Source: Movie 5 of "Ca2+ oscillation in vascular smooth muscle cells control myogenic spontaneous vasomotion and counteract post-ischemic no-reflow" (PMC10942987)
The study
The authors block the middle cerebral artery (MCA) of mice for 2 h with a filament, then withdraw it, and use two-photon microscopy through a cranial window in pentobarbital-anaesthetised mice to study arteriole wall movement, smooth muscle calcium and blood flow.

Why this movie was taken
It tests a genetic manipulation. In SMACreER:ME-Linker mice, smooth muscle cells express ME-Linker, a synthetic protein that tethers mitochondria to the endoplasmic reticulum, together with the calcium sensor GCaMP6s (green, brighter when cytosolic calcium rises). Left panel: MCA before occlusion. Middle panel: after 2 h occlusion and 22 h reperfusion (printed "Occ.2h Rec.22h"). White lines outline the vessel; the red outline appears to be the measured smooth muscle region. Right: calcium trace (ΔF/F0) before (dashed) and after (solid); bars 3% and 20 s. The printed clock runs from 1.08 to 108 s over 100 frames, about 1.08 s apart. Image scale bar 60 µm. There is no control-genotype panel.

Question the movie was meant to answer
How does smooth muscle calcium behave over time before and after transient occlusion in mice expressing ME-Linker?

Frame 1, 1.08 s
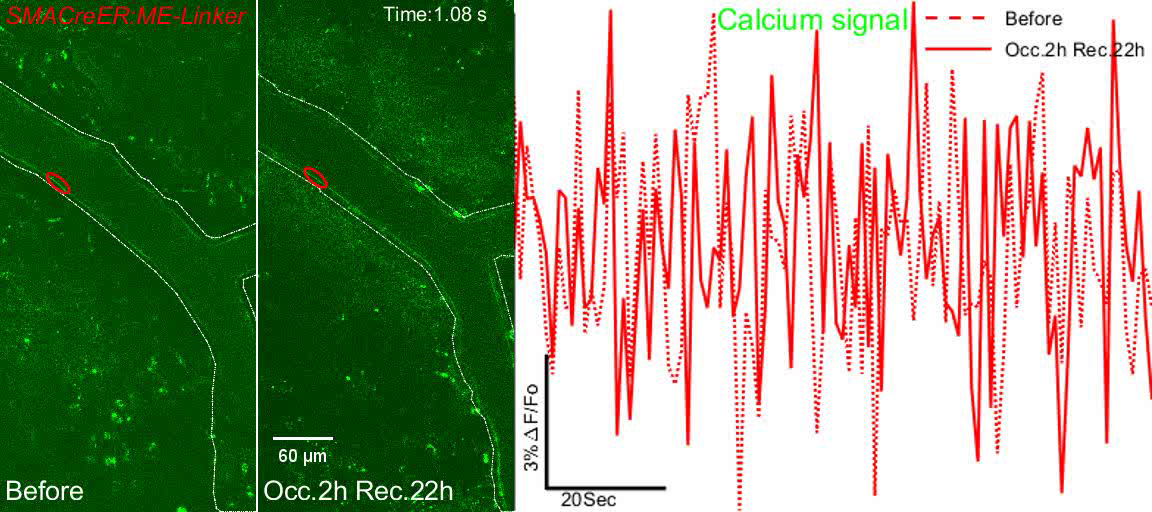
Smooth muscle cells wrap the MCA branch and set its calibre. Cytosolic calcium activates myosin light-chain kinase, and the cells contract. In anaesthetised mouse cortex, arteriolar smooth muscle expressing GCaMP6s gives about 7 calcium signals a minute, near 60% ΔF/F and 3.4 s long, which rise as the vessel narrows (PMC8294852). Such cycling depends partly on release and reuptake by the ER, with mitochondria buffering calcium at contact sites. ME-Linker forces these organelles together; in cell lines, enforced contacts raise mitochondrial calcium uptake (PMC5964177), so it could blunt the cytosolic cycle. The experiment asks how such cells behave before ischaemia and a day after it.

The vessel forks and measures 50 to 55 µm between its walls in both conditions, so there is no gross lasting constriction or dilation. GCaMP6s is dim along the wall; after reperfusion a few bright bodies of uncertain identity sit on it near the fork. The already complete trace stays within about 11% ΔF/F0 on both days. Each value is almost unrelated to the one before, upward and downward excursions are equally large, and there is no obvious 10 s rhythm: the pattern of noise more than of calcium flashes. The study's recording from a mouse without the linker does show flashes before occlusion, over a 30% range, but that is one vessel in another animal, so the difference cannot yet be assigned to ME-Linker.

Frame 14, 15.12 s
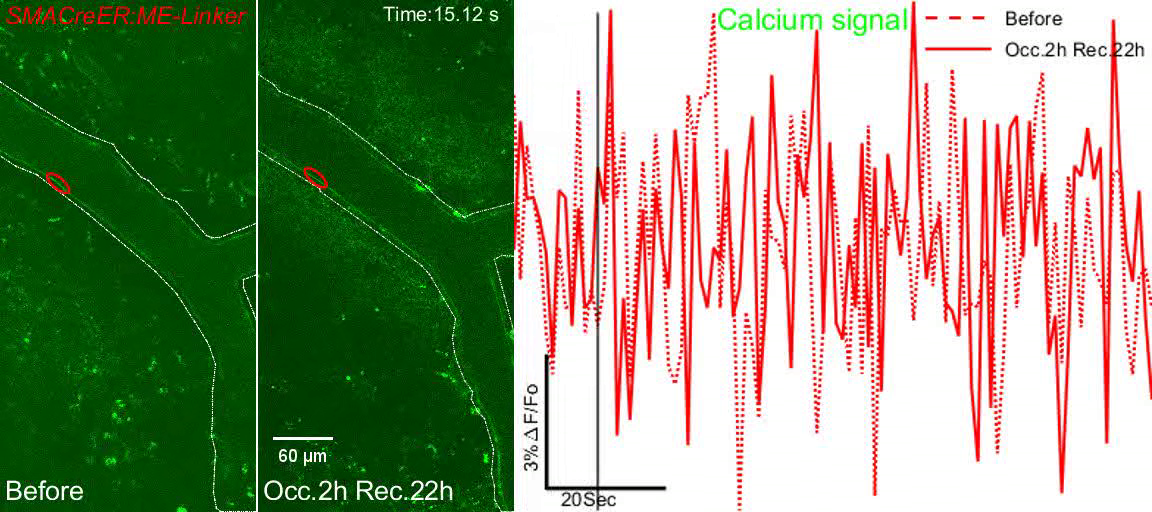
The smooth muscle shows no large calcium event over these 14 s. No wave of the size seen in linker-free vessels travels along the wall in either condition, and the vessel keeps its calibre within about 1 µm, so there is no sign of a coordinated contraction or relaxation. Smaller changes in the neighbours could escape notice, because even the plotted swings barely alter the visible brightness of the measured cells.

In the measured region, GCaMP6s falls by roughly 5% between about 2 and 7.5 s, then flips up and down every one to three samples until 15 s. The before and after traces share that early fall. Recordings made a day apart cannot be physiologically in step, and the complete traces are uncorrelated, so this is probably chance. Store-driven oscillations would be expected to recur; here nothing recurs clearly.

After reperfusion, the bright bodies on the wall near the fork hold steady. They could be smooth muscle cells with sustained high calcium, or autofluorescent perivascular cells such as macrophages; this movie cannot separate the two.

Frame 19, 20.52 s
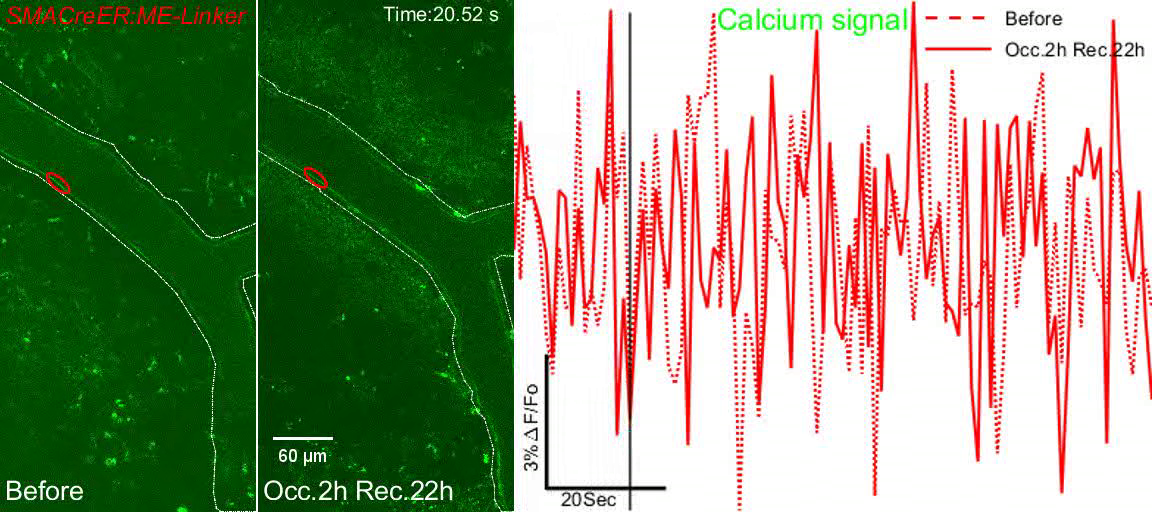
The smooth muscle still shows no large coordinated calcium event. In the reperfused vessel, GCaMP6s in the measured region jumps about 4% to one of its highest values at 17.28 s, then loses nearly 10% by the very next sample, partly rebounds and falls again by 20.52 s. A typical transient in these cells lasts about 3.4 s, near three samples (PMC8294852), so a lone spike followed by a deeper plunge is a poor match. Speed alone does not exclude calcium, however: flashes in the study's linker-free vessel also sometimes collapse within one sample, though they stand two to four times taller. Noise in this dim region is the likelier source, and faster sampling would be needed to exclude brief local release.

The pre-occlusion region also falls sharply, by roughly 6% just before 20.52 s, so such swings are not specific to reperfusion. Neighbouring wall does not visibly brighten or dim, but the swing is also barely visible in the measured cells themselves, so this says little about recruitment. The vessel does not visibly narrow or widen, and the bright bodies near the fork hold steady.

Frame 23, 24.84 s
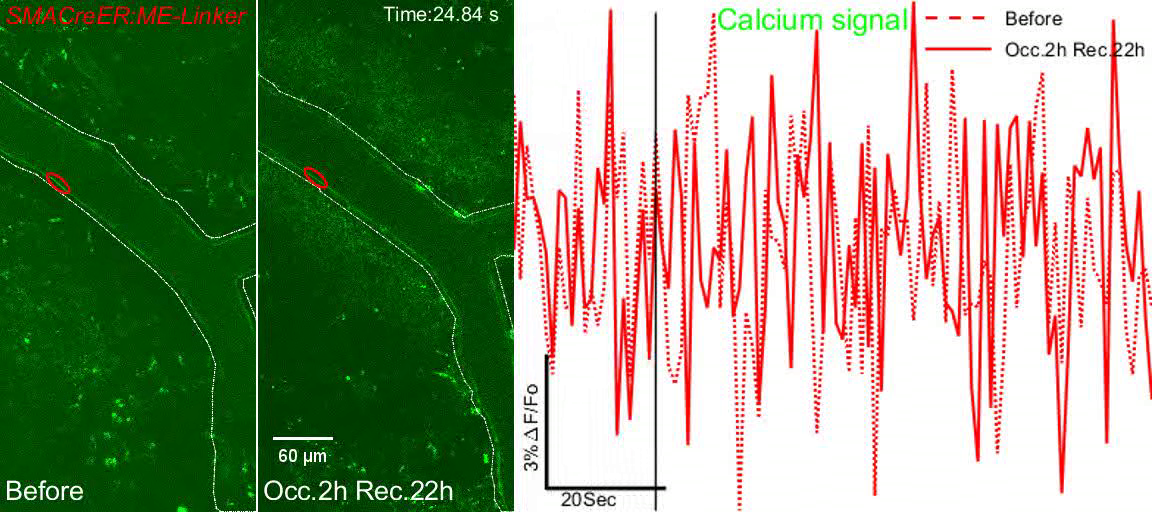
The smooth muscle remains without a visible coordinated calcium cycle: no wall segment flashes, the calibre holds, and the bright bodies near the fork stay steady. In the reperfused vessel, GCaMP6s in the measured region recovers nearly 5% by 22.68 s, drops about 3% in one sample, then regains about 4% by 24.84 s. Vasomotion near 0.1 Hz would spread a single rise and fall over roughly nine samples; these reversals are far faster. Breathing and heartbeat could jostle the wall, but the bright bodies shift by less than about 0.1 µm, so sideways motion is an unlikely cause. Movement in depth cannot be excluded, and photon noise remains the simplest source.

The pre-occlusion trace again turns at the same samples, low near 20.52 s and 23.76 s, high at 22.68 s and 24.84 s. The match is eye-catching, but in two unrelated, rapidly reversing traces a run this long is expected somewhere by chance, so it says nothing about calcium handling through ME-Linker.

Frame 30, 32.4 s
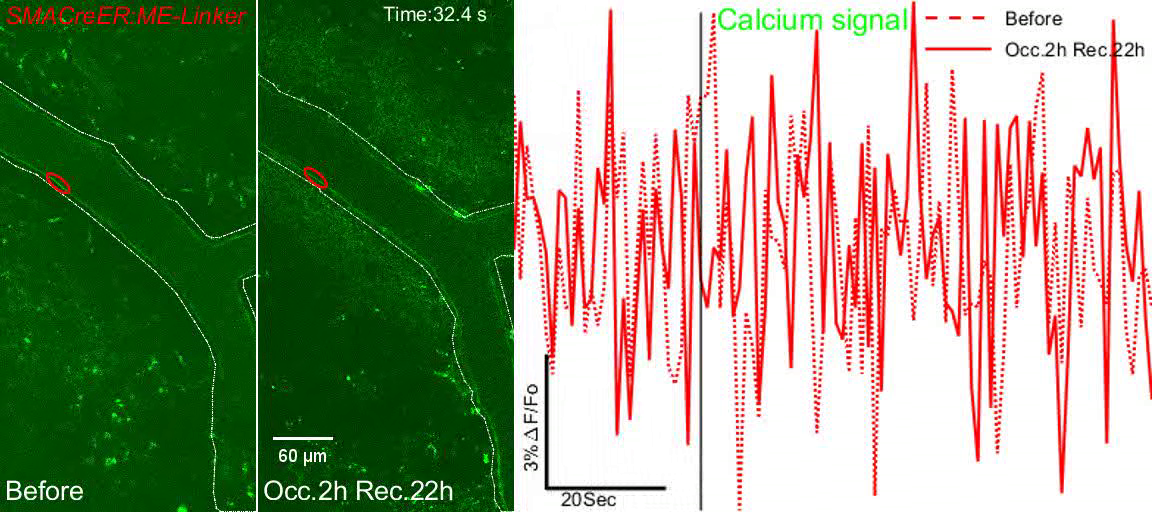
The pre-occlusion smooth muscle region gives its first swing slow enough to be a calcium cycle. GCaMP6s falls about 5% after 24.84 s, stays low for roughly three samples (27 to 29.16 s), jumps about 6% by 30.24 s and remains high through 32.4 s. A rise that holds fits sustained calcium entry or store release, and its pace approaches 0.1 Hz vasomotion. One unrepeated swing is not a rhythm, however, and calibre does not visibly follow it. Neighbouring wall stays unchanged too, although a 6% rise there would be hard to see.

The reperfused region behaves differently: it drops about 7% from 28.08 to 30.24 s, regains nearly all of it in one sample, then loses about 3% by 32.4 s. That one-sample trough looks more like noise than calcium clearance and refilling. The two traces now move in opposite directions, with one at its low as the other jumps up, as unrelated traces sometimes will.

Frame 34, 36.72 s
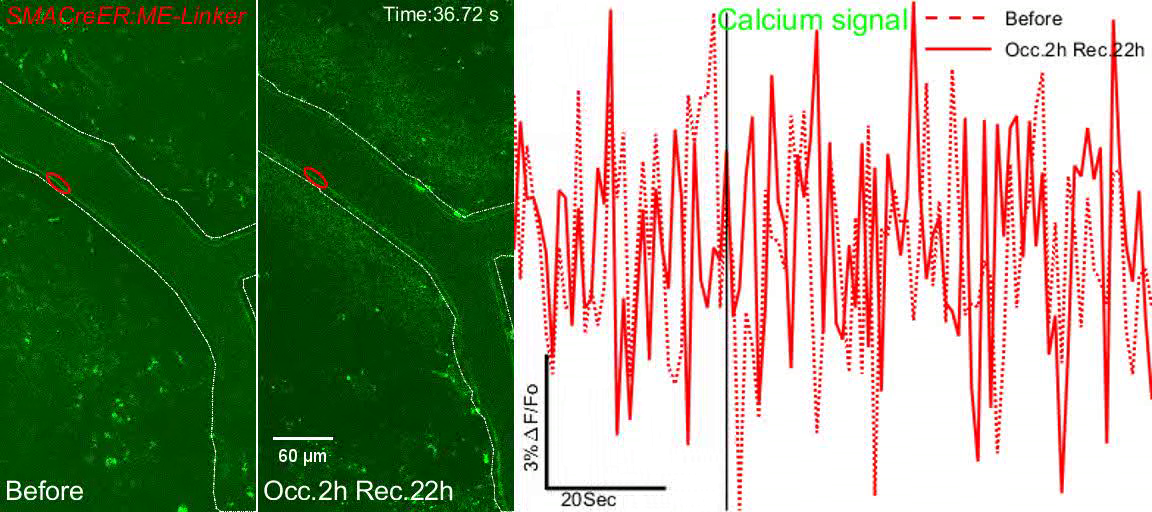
The pre-occlusion smooth muscle ends its one sustained high-calcium episode abruptly. GCaMP6s stays high through 33.48 s, peaks near +2% above that level at 34.56 s, then loses about 6.5% by 35.64 s and partly rebounds by 36.72 s. Staying high for about 4 s fits continued calcium entry or store release, and matches the usual 3 to 4 s of a smooth muscle transient (PMC8294852). The plunge is fast for pumping calcium back out, but flashes in the study's linker-free vessel also sometimes end within a sample, so it does not rule calcium out. The stronger doubt is size: the episode stands no higher than single-sample excursions elsewhere in the trace, so several noisy values could have run high by chance.

The reperfused region climbs more gradually, about 3.5% from 33.48 to 36.72 s with a pause midway. A small calcium rise is possible, but this is within the scatter. Neither wall visibly flashes and neither vessel changes calibre, so no coordinated contraction accompanies these fluctuations.

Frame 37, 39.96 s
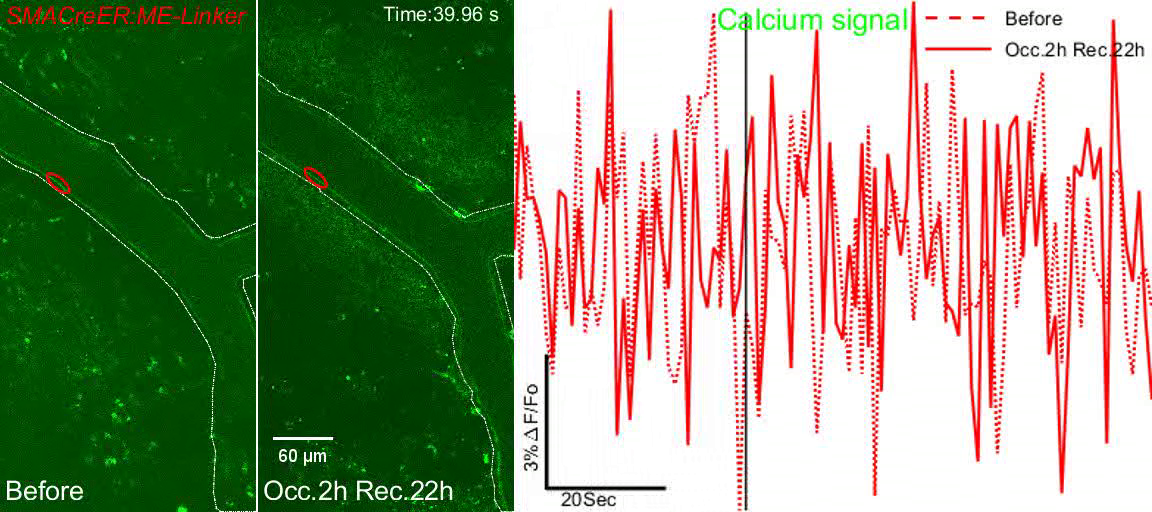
The pre-occlusion smooth muscle does not settle to a resting calcium level after its high episode. GCaMP6s sinks again, reaches the lowest value in its recording at 38.88 s, then regains about 4.5% in a single sample. That trough touches the bottom of the plot, so its true depth may be hidden. Calcium near rest leaves little for pumps to remove, so such a brief plunge is unlikely to be the cell emptying and refilling its cytosol. Photon noise fits better, and the wall slipping out of the focal plane remains possible.

The reperfused region loses nearly 4% by 37.8 s, then climbs about 3% over two samples. This slower rise could be modest store release or calcium entry, but it stays within the range of earlier fluctuations. In both conditions, neighbouring wall shows no visible flash, calibre holds and the bright bodies near the fork are steady, so there is still no sign of coordinated vasomotion.

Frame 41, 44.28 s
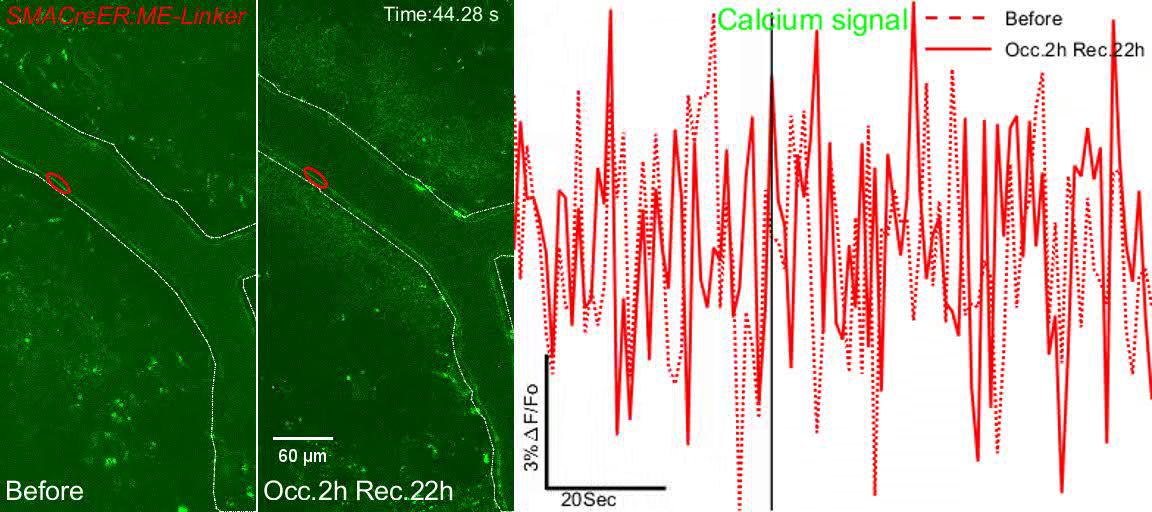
The reperfused smooth muscle does not carry its slower rise into a sustained calcium episode. GCaMP6s gains a little more by 41.04 s, about 4.5% above its 37.8 s low, then loses about 6% by the next sample, at 42.12 s. A gradual rise lasting some 3 s could be modest store release or calcium entry, and an abrupt end alone would not exclude it. The signal then climbs roughly 7% by 44.28 s, one of its higher values, but so irregular a sequence does not establish a cycle and fits noise equally well.

The pre-occlusion region sinks about 2% to a low at that same 42.12 s sample, then regains some 4% by 44.28 s. Two such irregular, uncorrelated traces will sometimes coincide by chance.

Neither wall visibly flashes, calibre holds, and the bodies near the fork stay steady. A calcium swing in the measured cells cannot be excluded, and at this size the frames could not show whether neighbours joined it; vasomotion strong enough to change calibre is absent.

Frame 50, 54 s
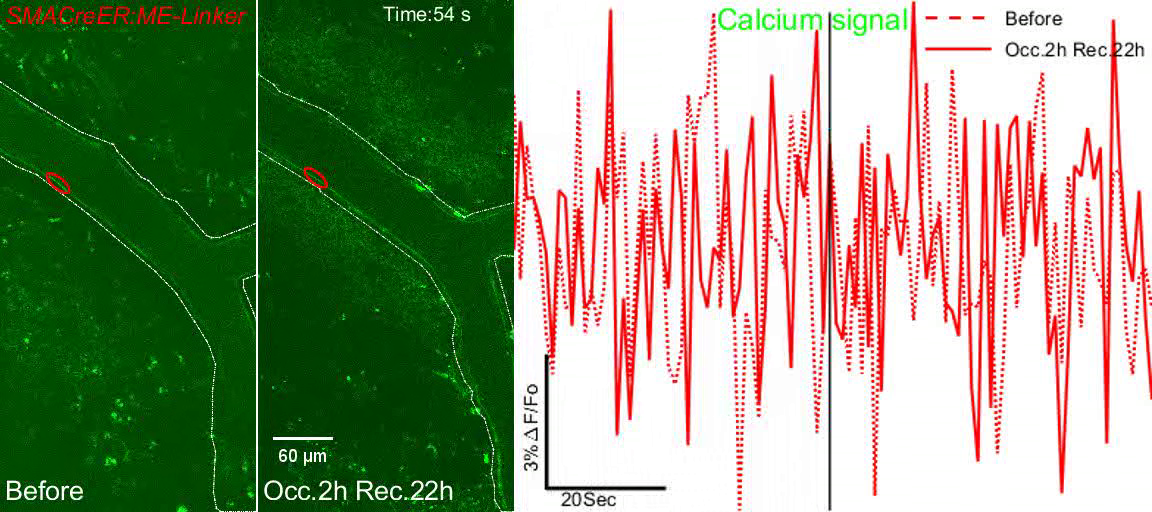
The smooth muscle reaches the halfway point without a repeating calcium cycle in either condition, although vasomotion near 0.1 Hz would have fitted about five cycles into this time. After reperfusion, GCaMP6s falls in a more graded way than before, about 6.5% over three samples from 44.28 to 47.52 s. Pump-driven clearance should slow as calcium nears rest, yet roughly half of this fall comes in the last step, and nearly 5% returns by 48.6 s. The signal then peaks at 51.84 s, one of its highest values, loses nearly 7% by the next sample and regains about 4% by 54 s. Back-and-forth on single samples is brief for smooth muscle, whose transients usually last about three samples.

The pre-occlusion region jumps up at 47.52 s and plunges to a low at 51.84 s, opposite to the reperfused region both times, again without any consistent relation between the two. The walls do not visibly flash and calibre holds. Swings of similar size and irregularity on both days give no clear sign that ischaemia changed calcium dynamics here.

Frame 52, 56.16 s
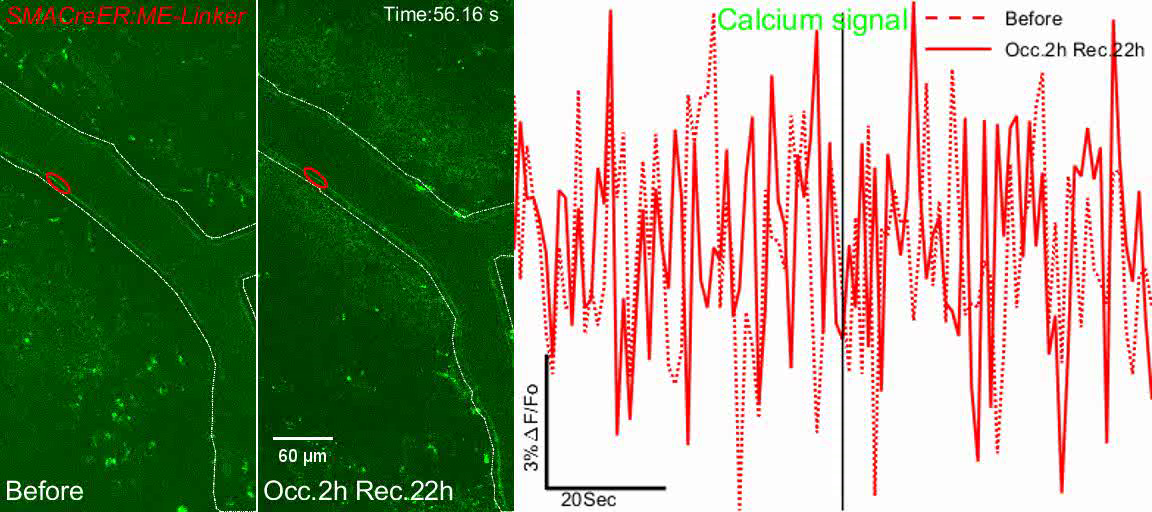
The smooth muscle still shows no coordinated calcium event. In the reperfused region, GCaMP6s loses about 4% in one sample after 54 s, then less than 0.5% more by 56.16 s. Fast-then-slow is the shape pump-driven clearance should give. However, the signal was already about this low at 52.92 s, so the 54 s high is a lone spike that returns almost to its starting level at once. Smooth muscle transients usually last about 3.4 s (PMC8294852), and the flashes that vanish within a sample in the study's linker-free vessel are several times larger, so noise is the likelier reading of a 4% spike.

The pre-occlusion region falls more gradually, by roughly 3 to 4% over the same two samples. Removal of calcium by ER and plasma-membrane pumps could produce this pace, but so could a short run of noise. Both regions now fall together after moving oppositely at 51.84 s, so their relationship keeps changing, as chance would predict. Neither wall visibly dims and calibre holds, so nothing suggests that the vessel relaxed.

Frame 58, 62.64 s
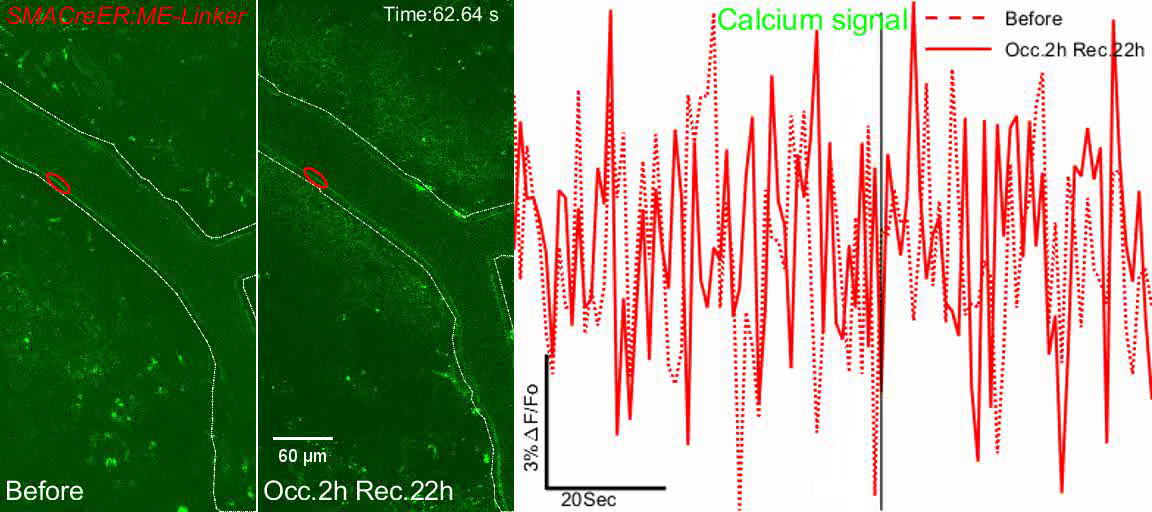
The smooth muscle is probably not cycling calcium on the timescale its signal now shows. After reperfusion, GCaMP6s reverses at every sample from 57.24 to 62.64 s, in steps growing from about 1.5% to 5%. The pre-occlusion region does the same in the opposite sense, including a loss of about 8% at 61.56 s and a rebound of about 6% in the next sample. A cycle of roughly 2.2 s is the fastest this sampling can represent, shorter than a single typical smooth muscle transient, and several times faster than the roughly 7 a minute these cells show elsewhere (PMC8294852). Photon noise fits. Heartbeat or breathing, undersampled, could also appear as alternation, but the bright bodies show no sideways jostling, so only movement in depth remains plausible.

The strict opposition between recordings a day apart cannot be physiological coupling; over six samples it is probably chance. The pattern occurs before ischaemia as well as after it, so injury is not needed to explain it. Neither wall visibly flashes, and calibre holds, so no vasomotion accompanies these swings.

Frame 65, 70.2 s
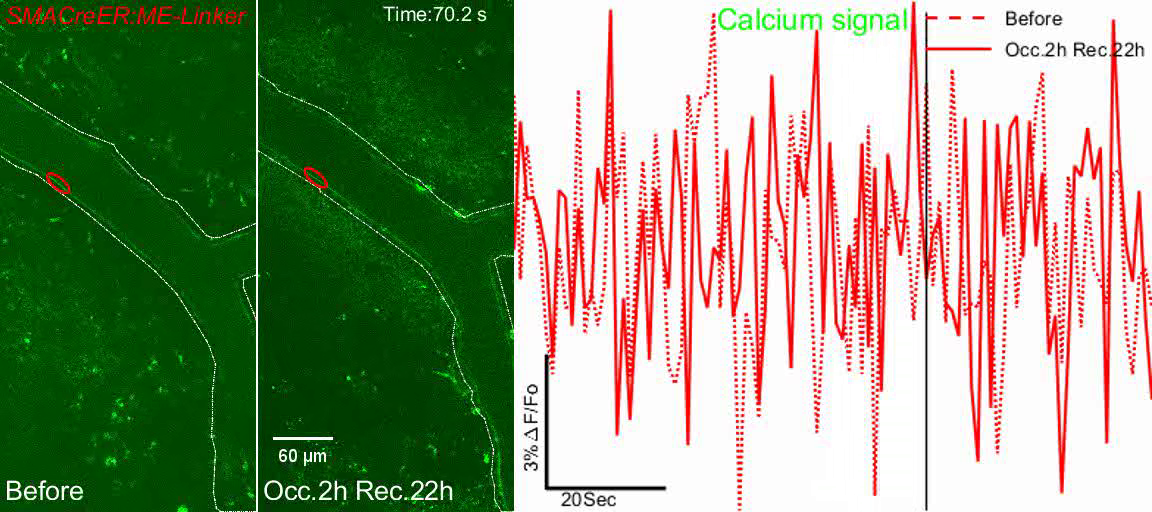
The reperfused smooth muscle gives its best candidate so far for a brief calcium transient. GCaMP6s climbs nearly 6% over two samples to its highest value, at 68.04 s, then falls about 6% over the next two, with the larger loss first. Store release or calcium entry, followed by pumping into the ER and out across the plasma membrane, could produce this rise and slowing fall, and its length of about 4 s matches smooth muscle transients in other mice, which are however near 60% ΔF/F (PMC8294852). It remains a weak case: the peak touches the top of the plot, a jump of about 5% opened the interval in a single sample, and two-sample slopes will sometimes arise from noise.

The pre-occlusion region dips to a low at 68.04 s and regains about 5% by 70.2 s, so equally large swings existed before ischaemia. Calibre holds, so even if the measured cells released calcium, no visible contraction followed. Whether neighbours joined in cannot be judged, because an event this small does not stand out even in the measured cells.

